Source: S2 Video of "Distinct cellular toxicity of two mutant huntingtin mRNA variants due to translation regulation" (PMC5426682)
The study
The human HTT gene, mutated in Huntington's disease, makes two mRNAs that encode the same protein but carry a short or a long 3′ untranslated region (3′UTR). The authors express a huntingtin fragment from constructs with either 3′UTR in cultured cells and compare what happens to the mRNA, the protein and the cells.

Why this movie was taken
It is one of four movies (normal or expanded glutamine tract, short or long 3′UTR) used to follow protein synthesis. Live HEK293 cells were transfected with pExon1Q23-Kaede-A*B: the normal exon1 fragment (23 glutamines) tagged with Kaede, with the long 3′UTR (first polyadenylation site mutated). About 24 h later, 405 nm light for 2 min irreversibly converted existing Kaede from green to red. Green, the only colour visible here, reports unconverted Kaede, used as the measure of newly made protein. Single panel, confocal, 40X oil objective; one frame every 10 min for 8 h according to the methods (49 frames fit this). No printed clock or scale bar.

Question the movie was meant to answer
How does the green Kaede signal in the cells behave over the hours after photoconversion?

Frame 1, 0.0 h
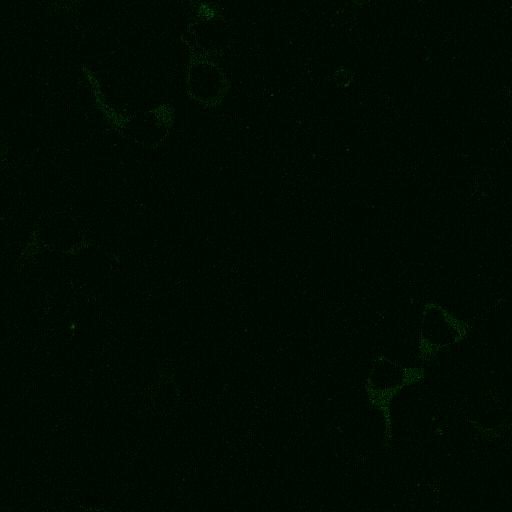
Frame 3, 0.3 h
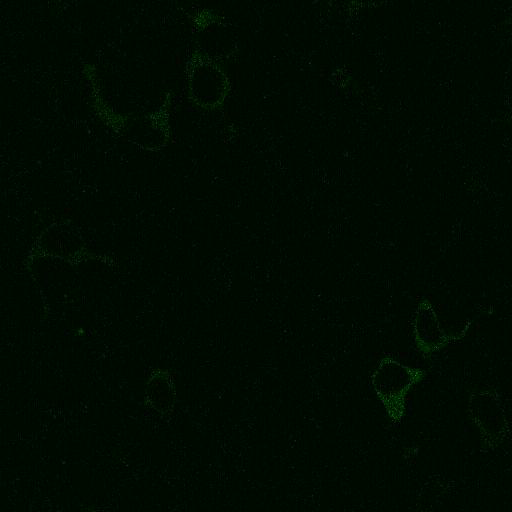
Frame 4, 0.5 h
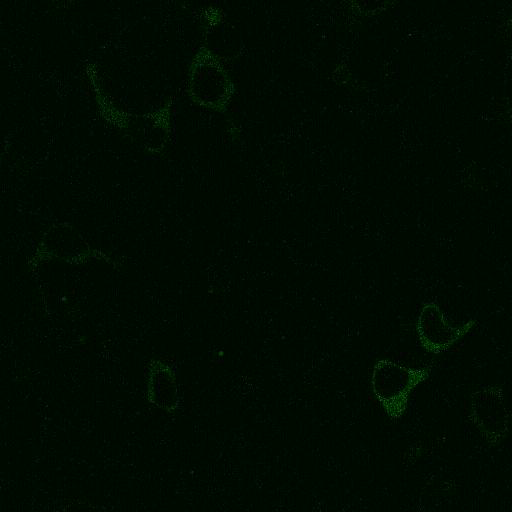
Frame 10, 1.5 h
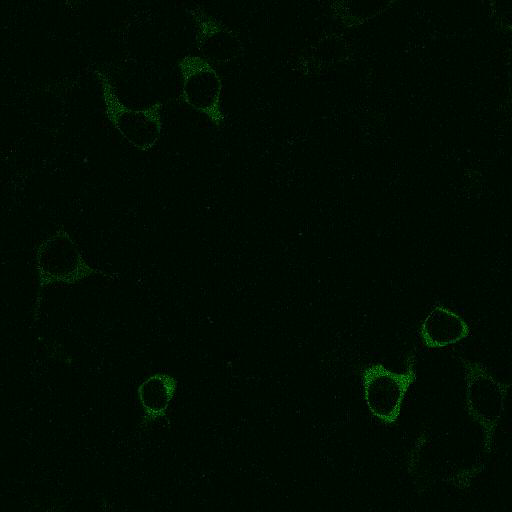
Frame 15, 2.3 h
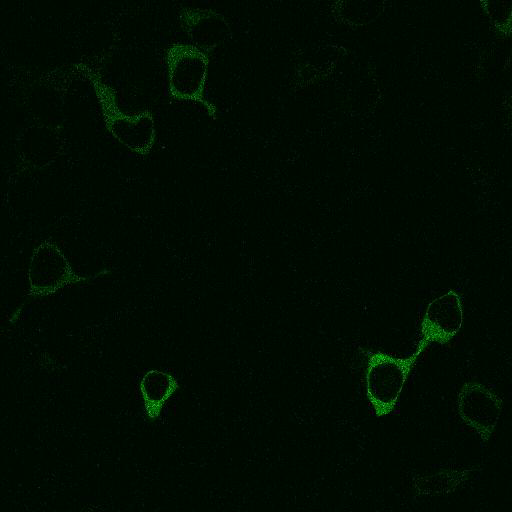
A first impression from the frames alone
Refilling slows early in bright cells but continues in weaker ones, so one shared first-order loss cannot explain all curves. Frames: unconverted fusion rises steeply and in all cells until about 3 h. The lower-left cell and the pair then end near their 3 h level, while the right-edge cell gains about half and the mid-left cell more than doubles. Established: constant synthesis with first-order degradation or bleaching approaches a plateau with a time constant that does not depend on expression level. Inference: cells sharing one loss rate should therefore level off together, so the divergence suggests loss rates that differ between cells, synthesis that changes over time (plasmid or mRNA decline, capacity limits or feedback in high expressers), or cells at different stages of transfection. A short-lived pool could explain the early plateau only in the bright cells. If real, averaging cells would hide the behaviour that matters when comparing 3′UTRs.

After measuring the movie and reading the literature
Cells refill with new protein along different curves
After existing tagged huntingtin fragment is switched from green to red, four of seven tracked cells slow their green refilling over hours while three keep gaining almost linearly; brighter cells tend to slow more but with clear exceptions, and green alone cannot say whether loss or synthesis differs.

The movie asks how fast unconverted (new) Kaede-tagged normal huntingtin fragment returns after the old pool is turned red. The first reader saw bright cells stop at their 3 h level while weaker ones kept gaining, and argued that one shared loss rate cannot fit both.

What cannot be tested comes first. There is no red channel, synthesis or proteasome block, z-stack or bleaching control, so no cause can be established.

What is seen: seven cells were tracked by cytoplasmic level, because integrated signal in one slice follows shape. All refill, but 4 of 7 bend (k 0.24-0.30 per hour) and 3 of 7 are close to linear (-0.04 to 0.05). Five other metrics, and cutting at 6 h, keep this split. From 3 to 7.5 h the mid-left cell gains 2.4-fold, the lower-left cell 1.24-fold. The divergence is clear in S4, weak in S3 and unsettled in S1.

The link to brightness is a trend, not a rule. In S2 all three bright cells bend and three of four dimmer cells do not; the right-edge cell is dim and bends fully. Among unclipped cells of all four movies, 6 of 7 bright and 2 of 10 dim cells bend, but the cut-offs were chosen afterwards. The rank correlation is 0.31 (p 0.23, n=17), 0.57 (p 0.02) without one near-noise cell, and -0.05 with four clipping cells included. Two of those bright S1 cells accelerate during the first 3 h.

The wording also overstates the plateau. The lower-left and upper pair cells still gain about 25% from 3 to 5.2 h. The lower pair cell rounds up, leaves focus and shrinks after about 4.5 h, and its partner loses 40% of its area.

What it means is inferred. One constant loss rate with constant synthesis fits poorly. Two S4 cells accelerate, which needs rising synthesis rather than a different loss. Faint cells emerge after about 2 h, as asynchronous transfection, or refocusing, would give. I favour changing synthesis plus optical geometry (0.50) over differing loss (0.17) or a limit in high expressers (0.13). Against my choice, an age proxy predicted nothing (n=6), and the mid-left cell's apparent acceleration is small.

The source paper plots only means: Fig 7C is nearly linear for about 6 h, then flatter, with widening error bars. Dispersed single-cell expression after transfection is known (PMC4169511), as is the difficulty of separating rate constants from one trace. What is left is a new instance: real heterogeneity, a tentative brightness trend and an undetermined cause.

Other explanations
(1) Loss rates differ between cells: ~0.17. For: k 0.24-0.30 in 4 of 7 S2 cells against ~0 in 3 of 7. Against: accelerating cells (S4 C, D) need rising synthesis as well. Untested: needs the red channel. 
(2) Geometry, focus and volume make most of the divergence: ~0.15. For: PA and PB round up and shrink, ML jumps after f44, LL fluctuates, one plane only. Against: RE and ML are attached with visible nuclear rings and separate before 6 h under every metric. Untested: needs z-stacks. 
(3) Capacity limit or feedback in high expressers: ~0.13. For: 6 of 7 unclipped bright cells bend against 2 of 10 dim ones; early slope change also falls with level among unclipped cells (rho -0.52, p 0.048, n=15). Against: RE is dim and bends fully; S1 A and D accelerate; S3 D hardly bends; with clipped cells included rho is -0.05 (curvature) and -0.30, p 0.21 (slope change); levels are pooled across constructs. 
(4) Photobleaching or accidental conversion by imaging as cause of divergence: <0.05; the same dose reaches all cells. No control. 
(5) Display saturation: not in tracked S2 cells; real in S1, S3 and S4, where it makes false plateaus near 240. Milder display compression cannot be excluded but does not explain RE, or S1 A and D.

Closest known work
Nearest opened: PMC4169511, single-cell GFP time courses after transfection with dispersed onset, a rising phase and a steady level; same kind of heterogeneity, but mRNA lipoplexes and no photoconversion. What is left as new is only the instance: post-conversion refill of huntingtin exon1-Kaede in plasmid-transfected HEK293 cells, 4 of 7 cells bending. 
PMC5426682 (opened): same movies, averages only. 
PMC9110294 (opened): rate constants of translation models are not separately identifiable from single-cell traces under the ODE model; the limit met here. 
PMC3630207 (opened): Dendra2 green recovery and red loss measured together to separate delivery from loss, the measurement missing here; plants, membrane protein. 
PMC4124811 (opened): review citing Tsvetkov 2013 that diffuse mutant huntingtin is degraded faster in cortical than striatal neurons. 
PMC3900497 (Tsvetkov 2013) and PMC2640959: tried, not in the open collection, so untested; the first could already report huntingtin turnover varying between single cells. 
PMC4990281: abstract only.

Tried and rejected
My first report said brightness and curvature were unrelated (rho -0.05, n=21). That pooled four clipping cells, fitted over shorter windows, with the rest; without them a positive trend appears, so I withdraw it. It remains sensitive to which cells are kept: p 0.84, 0.23, 0.02 and 0.06 for n=21, 17, 16 and 15. Integrated signal: dominated by rounding, cropping and merging (TM merges with a neighbour after ~f24), not used for k. F0/early slope as an age or turnover proxy: no relation (n=6). TR dropped after mitosis, PA after f27, PB after f43, TM after f41. Drift of background, repeated frames: none.

